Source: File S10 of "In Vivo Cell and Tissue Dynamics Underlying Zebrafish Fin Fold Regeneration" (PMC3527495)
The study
The authors amputate the tail fin fold of 2-days-post-fertilization zebrafish larvae with a scalpel, just distal to the notochord, and use live confocal imaging of transgenic larvae to describe how the epidermis and the mesenchymal cells between its layers behave during regeneration.

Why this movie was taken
It follows the mesenchymal cells in an amputated fin fold; a separate movie shows an uncut control. The anaesthetised larva is double transgenic. Green is osteopontin:eGFP, which labels mesenchymal cells of the fin fold, among other structures. Red is EF1α:mKO2-zCdt1, a nuclear marker of cells in the G0-G1 phase of the cell cycle; red and green overlap appears yellow to orange. Single panel, maximum-intensity projection of confocal z-stacks (40× oil objective), registered to correct for drift. One frame every 5 min, about 6 h; the printed clock runs from 30 to 385 min, apparently minutes after amputation. Scale bar 50 µm. The orientation of the larva is not stated for this movie.

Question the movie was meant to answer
How do the labelled mesenchymal cells behave in the first hours after fin fold amputation?

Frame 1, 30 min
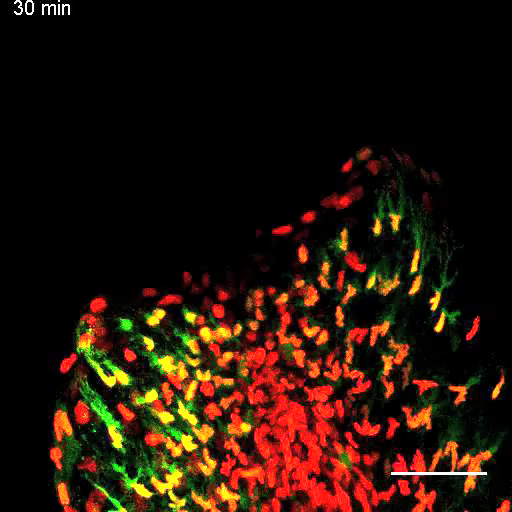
The larval fin fold is a thin double sheet of epidermis with mesenchymal cells between its layers. In intact folds, these cells send branched processes toward the margin, among the collagen-like actinotrichia that stiffen the fold. Amputation removes the distal fold, and the movie asks whether the surviving mesenchymal cells keep their shape and position, migrate toward the wound, or change cell-cycle state.

At 30 min the cut edge runs obliquely across the stump, between a corner at one side and a protruding lobe at the other. Away from the cut, mesenchymal cells still look polarised: osteopontin:eGFP fills long processes pointing outward from cell bodies along the flank and in the lobe, where they fan into fine branches. Close to the cut, several eGFP-positive cells are compact or rounded with short processes, which probably reflects retraction or severing, though one frame cannot show that.

Most of these cells carry nuclear mKO2-zCdt1, placing them in G0-G1, so widespread cell-cycle entry is not evident. The marker is not mesenchyme-specific: eGFP-negative nuclei along the cut and outer margins are probably epidermal, and the dense cluster deeper in the stump is probably tissue around the notochord tip. There is no sign yet of mesenchymal cells massing at the wound.

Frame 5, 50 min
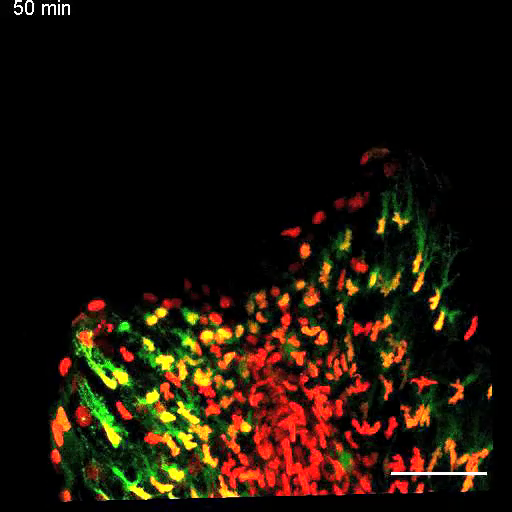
The mesenchymal cells largely hold their ground over these 20 minutes: there is no collective advance, and the cut edge barely moves. The rounded eGFP-positive cells near the wound stay compact, neither extending new processes nor drawing in further, so any retraction or severing probably happened before 30 min. Cells along the flank and in the lobe keep their long outward processes, which suggests that their polarity survives where local tissue is less damaged. Between the deep cluster and the lobe, a few cells look slimmer and more parallel, with their long axes toward the cut. This could be early elongation, but a change in sampled depth could look similar.

Along the lobe's cut edge, presumed epidermal nuclei shift a few micrometres toward its tip, more than neighbouring mesenchymal cells do, hinting that the epithelium is adjusting first. At the opposite corner, small mKO2-positive fragments appear, possibly from a dying cell. Most mesenchymal nuclei retain mKO2-zCdt1, so no widespread exit from G0-G1 is evident.

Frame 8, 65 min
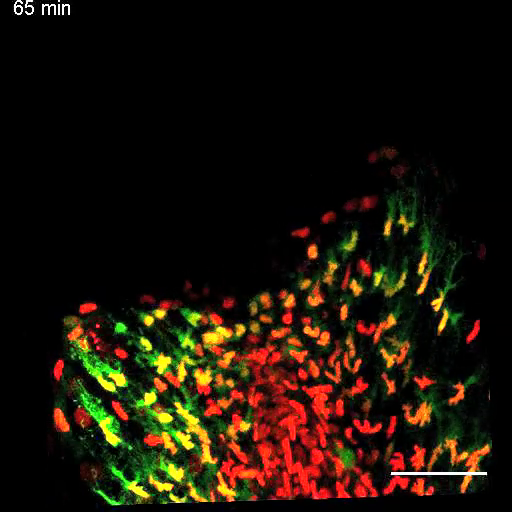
The epidermis is sliding outward at both ends of the cut, and the mesenchymal cells only partly follow. Presumed epidermal nuclei at the two ends move apart by roughly 9 µm, steadily over the interval. Mesenchymal cells in the lobe move the same way about half as far, those behind the opposite corner move only about 1 µm, and cells nearer the base do not shift. Opposite motions cannot come from simple drift, and the lag of the mesenchyme supports the idea that the epithelium leads and drags the cells beneath it. Tissue relaxation or a change in fold flatness could add to it.

Flank and lobe cells keep their outward processes. One eGFP-positive cell a few cell widths behind the cut becomes star-shaped and stays so, perhaps extending short protrusions. The mKO2-positive fragments at the corner rearrange into a looser string, which fits debris from a dying cell, possibly inside a phagocyte. Mesenchymal nuclei still retain the G0-G1 marker.

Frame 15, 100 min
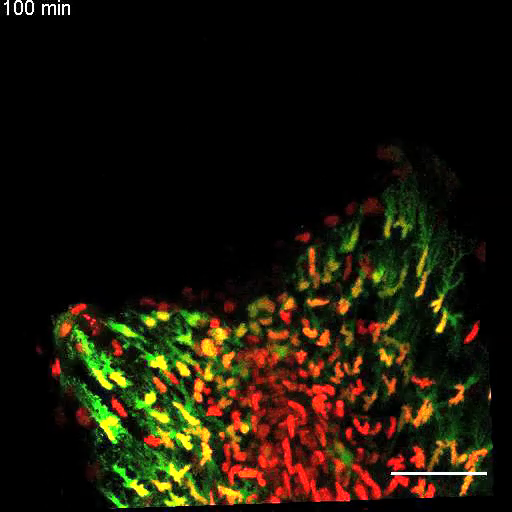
The mesenchymal cells near the wound are starting to change shape individually, while the population as a whole stays put. Behind the corner of the cut, a rounded eGFP-positive body and a neighbouring mKO2-positive cell become linked by a stretched bridge at about 75-80 min. By 90 min they form a slender spindle pointing outward, which persists. This could be one cell re-extending a retracted process or two cells aligning; overlap in projection cannot separate them. In the lobe, a rounded eGFP/mKO2-positive cell just behind the edge also lengthens toward the cut. Both suggest that rounded cells can regain polarity, probably through renewed protrusion.

The cut edge does not advance, and spreading largely stalls at the lobe, though the opposite corner still shifts outward a few micrometres. The mKO2-positive fragments there move roughly 10 µm toward the margin after 90 min, faster than the surrounding tissue, which strengthens the idea that a motile phagocyte carries them. Most mesenchymal nuclei remain mKO2-positive, so reshaping occurs without widespread G0-G1 exit.

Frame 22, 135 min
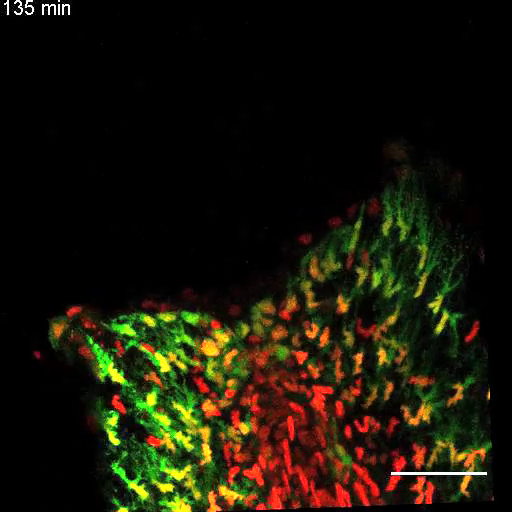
The mesenchymal cells are still reshaping individually, without massing at the wound. The clearest case is in the lobe: a short, blunt eGFP-positive cell just behind the cut becomes a slim spindle whose tip reaches the line of presumed epidermal nuclei, strengthening the idea that cells near the wound can re-extend. Its neighbours show more eGFP right up to the edge, possibly new protrusions. Behind the opposite corner, the spindle described earlier becomes broader and more compact, so that elongation was transient.

Along the flank, the broad process fans narrow and shorten, most clearly between 110 and 120 min, and one cell is left almost without its fan. This could be retraction, but neighbouring margin nuclei vanish too, so the flank edge has probably tilted or curled out of the imaged volume.

The mKO2-positive fragments scatter and dim without moving farther outward, consistent with debris breakdown but adding no support for a migrating phagocyte. Most mesenchymal nuclei keep the G0-G1 marker.

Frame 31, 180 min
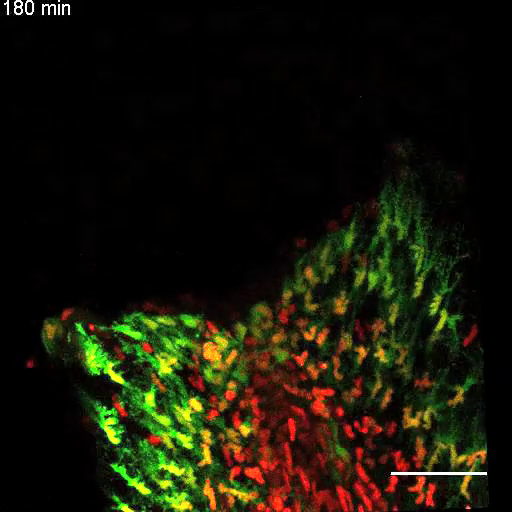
The mesenchymal cells along the flank beside the cut corner recover broad outward fans, while the population still does not mass at the wound. Two strongly eGFP-positive cells that were narrow at 135 min widen between about 150 and 160 min into brushes with ragged outer edges, and they remain broad at 180 min. The earlier narrowing was therefore not lasting retraction. Either the flank edge has tilted back into the imaged volume or the processes have regrown; margin nuclei do not clearly return with them, so regrowth remains possible.

Behind the same corner, several blunt cells become slimmer and point obliquely outward, probably as neighbours realign along shared matrix or tension. The corner itself moves outward only a few micrometres, and the rest of the cut edge does not advance. In the notch beside the notochord tip, eGFP/mKO2-positive cells stay rounded, so recovery of polarity is uneven. The lobe spindle blurs, but its tip stays within a couple of micrometres of where it was at 135 min, so that re-extension has held for about an hour. mKO2-zCdt1 is dimmer across the whole stump, though still visible in many mesenchymal nuclei; a decline this general does not indicate G0-G1 exit.

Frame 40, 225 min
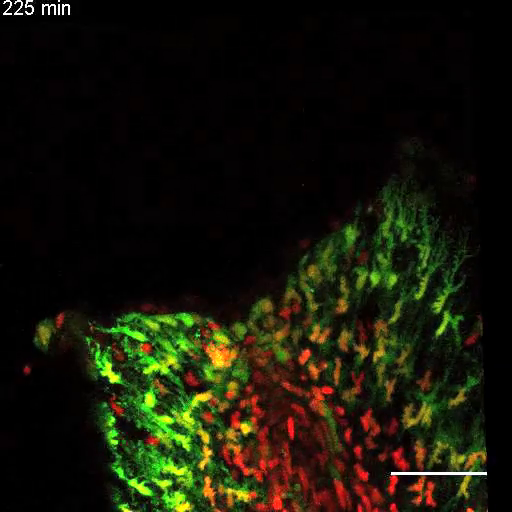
A mesenchymal cell behind the notch regains an elongated shape. This rounded eGFP/mKO2-positive cell stays compact until about 200 min, turns wedge-shaped by 210 min and is a slender, curved spindle by 225 min, with one end toward the notch. Its body shifts by at most about 5 µm, mostly in the last few minutes, so it is probably extending a process, though that could be the start of movement.

Closer to the wound, the bright granular body beside the notochord tip first contracts at 200-210 min, then within 5-10 min spreads into a lobed shape with about twice the bright area, touching the neighbours on either side; specks lie nearby at 225 min. It was granular before this, so the change is in shape and contact rather than a sudden break-up. It could be a phagocyte loaded with labelled debris, or a dying cell, with some of the spread due to overlapping neighbours.

Along the flank, the mesenchymal fans fade again and one narrows to a thin strip, while the corner's presumed epidermal cells shift about 3-4 µm outward. This repeat favours a flexing flank edge over the regrowth I suggested at 180 min. The cells still do not mass at the wound. Some lobe cells show weaker mKO2, but dimming elsewhere prevents reading this as G0-G1 exit.

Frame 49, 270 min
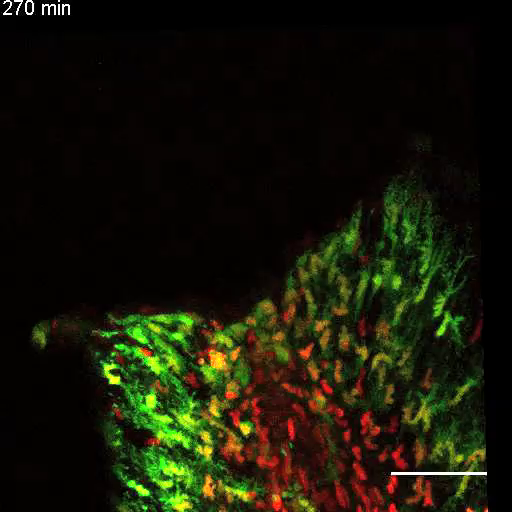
The curved mesenchymal-looking spindle behind the notch is now clearly motile, and it turns around. Between 225 and 240 min its rear draws in, leaving a rounded body about 5-7 µm nearer the notochord tip. From 255 to 265 min it lengthens again, this time toward the base of the stump, and by 270 min its body lies about 10 µm deeper than at 250 min. That is repeated extension followed by rear retraction, so the spindle at 225 min was the start of migration rather than a process put out by a stationary cell. It is not homing to the wound, since it ends farther from the cut; its rounded, roaming style also leaves open a leukocyte carrying both labels.

The granular body beside the notochord tip puts out pointed extensions by 250 min, then becomes more compact by 270 min, with a separate piece beside it. Such activity favours a living phagocyte over a cell simply breaking up, though an overlapping neighbour could supply one point.

Behind the corner and in the lobe, eGFP-positive cells look slimmer and more parallel, probably sharing alignment along matrix or tension. The cut edge does not advance. mKO2-zCdt1 stays dim across most of the stump, which cannot be read as G0-G1 exit.

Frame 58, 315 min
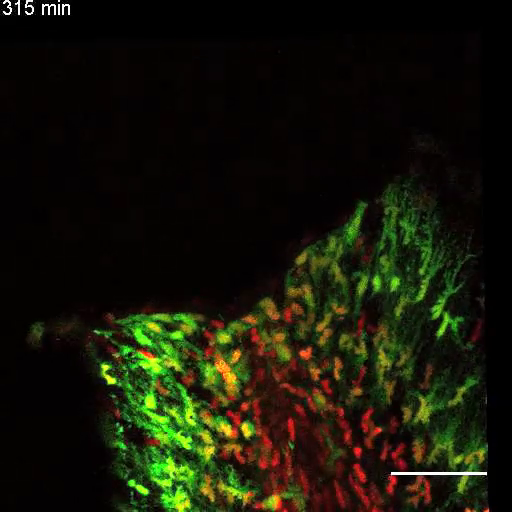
The phagocyte-like granular cell beside the notochord tip stretches into a rod, so it is probably still actively remodelling itself. It lengthens inward from about 285 min, reaches about 20 µm by 300 min and holds that shape to 315 min, still granular, while the small piece beside it fades or merges. Sustained elongation further weakens the idea of a cell breaking up, though a neighbouring cell at its inner end may add to the apparent length. It extends away from the cut, so it is not simply homing to the edge.

The motile eGFP/mKO2-positive cell behind the notch continues deeper into the stump. It pauses as a rounded body until 295 min, stretches at 300 min and by 310 min lies about 11 µm farther toward the base, as a slender process beside its route disappears. It has now migrated in several separate bouts, all recent ones away from the wound.

In the lobe, the edge spindle seen earlier sharpens again into an outward spike, its tip advancing roughly 10 µm between about 265 and 295 min and then holding. Individual cells thus move or reshape in different directions without massing at the wound. Cells at the rim of the notch begin to show stronger mKO2, against continued fading elsewhere; whether they are accumulating the G0-G1 marker or coming into better view is unclear.

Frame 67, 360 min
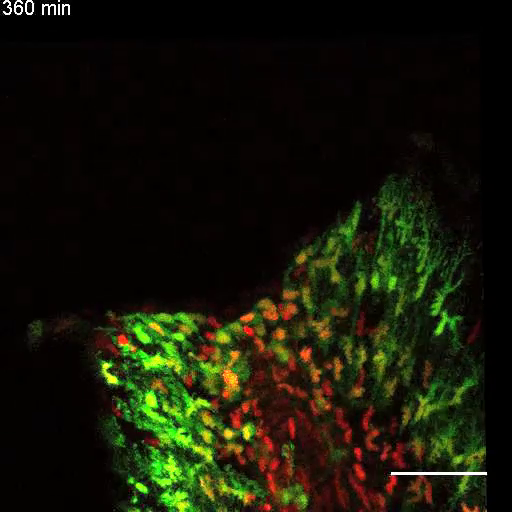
The granular, phagocyte-like cell beside the notochord tip completes its stretch by drawing in its outer end. Its rod shape persists to about 340 min, then gathers into a rounded body by 345-350 min near the former inner end, shifting its centre roughly 5 µm inward. This resembles extension followed by rear retraction, so the rod was a transient phase of movement, though a detaching or overlapping neighbour could mimic it.

Behind the cut corner, a slender mKO2-positive cell with little eGFP moves about 13 µm toward the corner between 330 and 350 min, and its front is rounded by 360 min. It passes eGFP-positive neighbours that barely shift, so it is migrating rather than being carried. It could be a leukocyte or an epidermal cell, and is not clearly mesenchymal.

Around the rim of the notch, several rounded cells that carried only weak mKO2 become distinctly brighter, with compact nuclei, while the marker keeps fading in the rest of the stump. They may be accumulating mKO2-zCdt1 in G1, perhaps after a recent division, but their nuclei also sharpen, so the rim may have tilted into the imaged depth.

Deeper, one eGFP-positive mesenchymal cell appears to replace a straight process with a branched one angled toward the notochord tip. The lobe spike persists and the outer edge does not advance.

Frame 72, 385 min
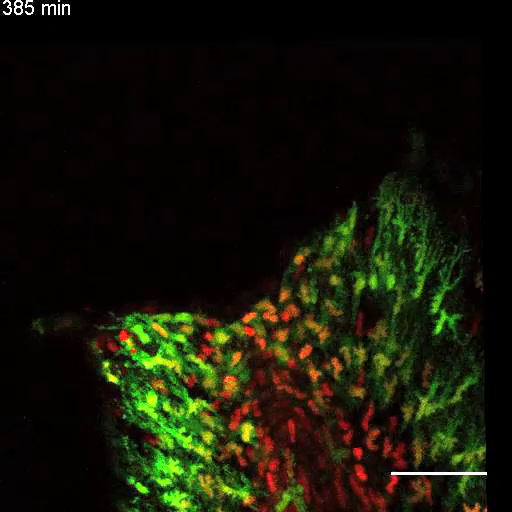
The mesenchymal cells still reshape and move individually. The motile eGFP/mKO2-positive cell behind the notch, parked since about 310 min, bridges roughly 10 µm to a similar neighbour at 365 min, and only one larger body remains from 370-375 min. The two have probably moved into overlap in projection; fusion cannot be inferred. At the base of the stump, a rounded eGFP-positive cell puts out several arms by about 375 min and stays branched, showing that protrusion is not confined to the wound margin.

The phagocyte-like cell beside the notochord tip loses its bright double-labelled core between about 355 and 370 min, leaving a dimmer body with a compact mKO2 patch. Such a quick loss is more likely the loaded cell or its contents leaving the imaged depth than digestion. The mKO2-positive migrant stalls at the corner, with specks beside it.

The cells at the notch rim are now among the brightest for mKO2, about twice their level at 205-230 min, against general fading elsewhere, so local G1 accumulation or better focus there both remain possible.

After about six hours the outer edge has hardly advanced. In the lobe, however, the eGFP-positive front has crept about 9 µm outward since 65 min and now fills the rim once marked only by presumed epidermal nuclei. Behind the opposite corner it has not advanced.

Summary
The larval fin fold is two epidermal sheets with branched mesenchymal cells between them. At 30 min, mesenchymal cells in the flank and lobe are polarised outward, whereas many near the cut are compact or rounded. By 65 min, presumed epidermal nuclei at the two ends of the cut have slid apart; lobe mesenchyme follows only about half as far and basal cells stay put, so the epithelium probably leads.

From about 75 min, individual cells behind the cut elongate, some transiently. A lobe edge cell extends a spindle by 110-135 min, keeps it, and sharpens it into a spike by 295 min that lasts to the end. The lobe's eGFP-positive front creeps about 9 µm outward after 65 min and fills the rim, but does not advance behind the opposite corner. The flank fans widen and fade, probably as the edge flexes. Behind the notch, one eGFP/mKO2-positive cell elongates by 225 min, moves inward to 240 min, reverses, and travels toward the base until 310 min. Beside the notochord tip, a granular, phagocyte-like cell reshapes between 200 and 370 min.

mKO2-zCdt1 fades across most of the stump, as it does in the uncut control, but rises at the notch rim after about 255 min.

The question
The movie answers this partly. In the first hours, mesenchymal cells mostly stay near their starting positions and remodel individually: some near the cut regain elongated, wound-directed shapes, cells at the notch largely stay rounded, and the one cell with a long continuous track (over 30 µm of path) ends farther from the wound. Comparing 30, 100 and 180 min shows the reshaping; 65 and 385 min show the lobe mesenchyme filling the rim. This is modest local accumulation, from creeping cells and extended processes, without mass migration. Overall eGFP behind the corner rises about as much deep in the stump as near the cut, so it is not wound-specific.

In the uncut control, mesenchymal cells near the notochord tip remain elongated and branched for the whole recording, which supports amputation as the cause of the rounding here; the rounding itself happened before this movie begins. Flank flexing, crowding in projection and fading limit conclusions about process retraction and cell-cycle change.

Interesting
1. The granular cell beside the notochord tip stretches into a rod (300-340 min), rounds up near its inner end, then loses its bright core by 370 min. It could be a macrophage clearing labelled debris; macrophages are recruited rapidly to larval fin amputations [PMC5596562]. I am moderately confident it is a living phagocyte, less so of its type. An mpeg1 reporter with a dying-cell label and thicker z-stacks would test this, and would also show whether the roaming cell behind the notch is mesenchymal.

2. mKO2-zCdt1 roughly doubles in rounded cells at the notch rim between about 230 and 380 min while it fades elsewhere. This could mean local accumulation in G1, possibly after division, or nuclei tilting into focus; confidence is low. The general fading is no evidence of G0-G1 exit, because the uncut control fades at least as much. EdU labelling and an S/G2/M reporter with deeper stacks would separate these.

3. Cells at the notch stay rounded while flank and lobe cells remain polarised. In other fin work, mesenchymal cells lie elongated along actinotrichia and grip them with pseudopodia [PMC7591588], so local loss of this matrix might limit polarity; the pattern is fairly clear, the cause speculative. Imaging actinotrichia with membrane-labelled mesenchyme, and varying cut position, would test it.

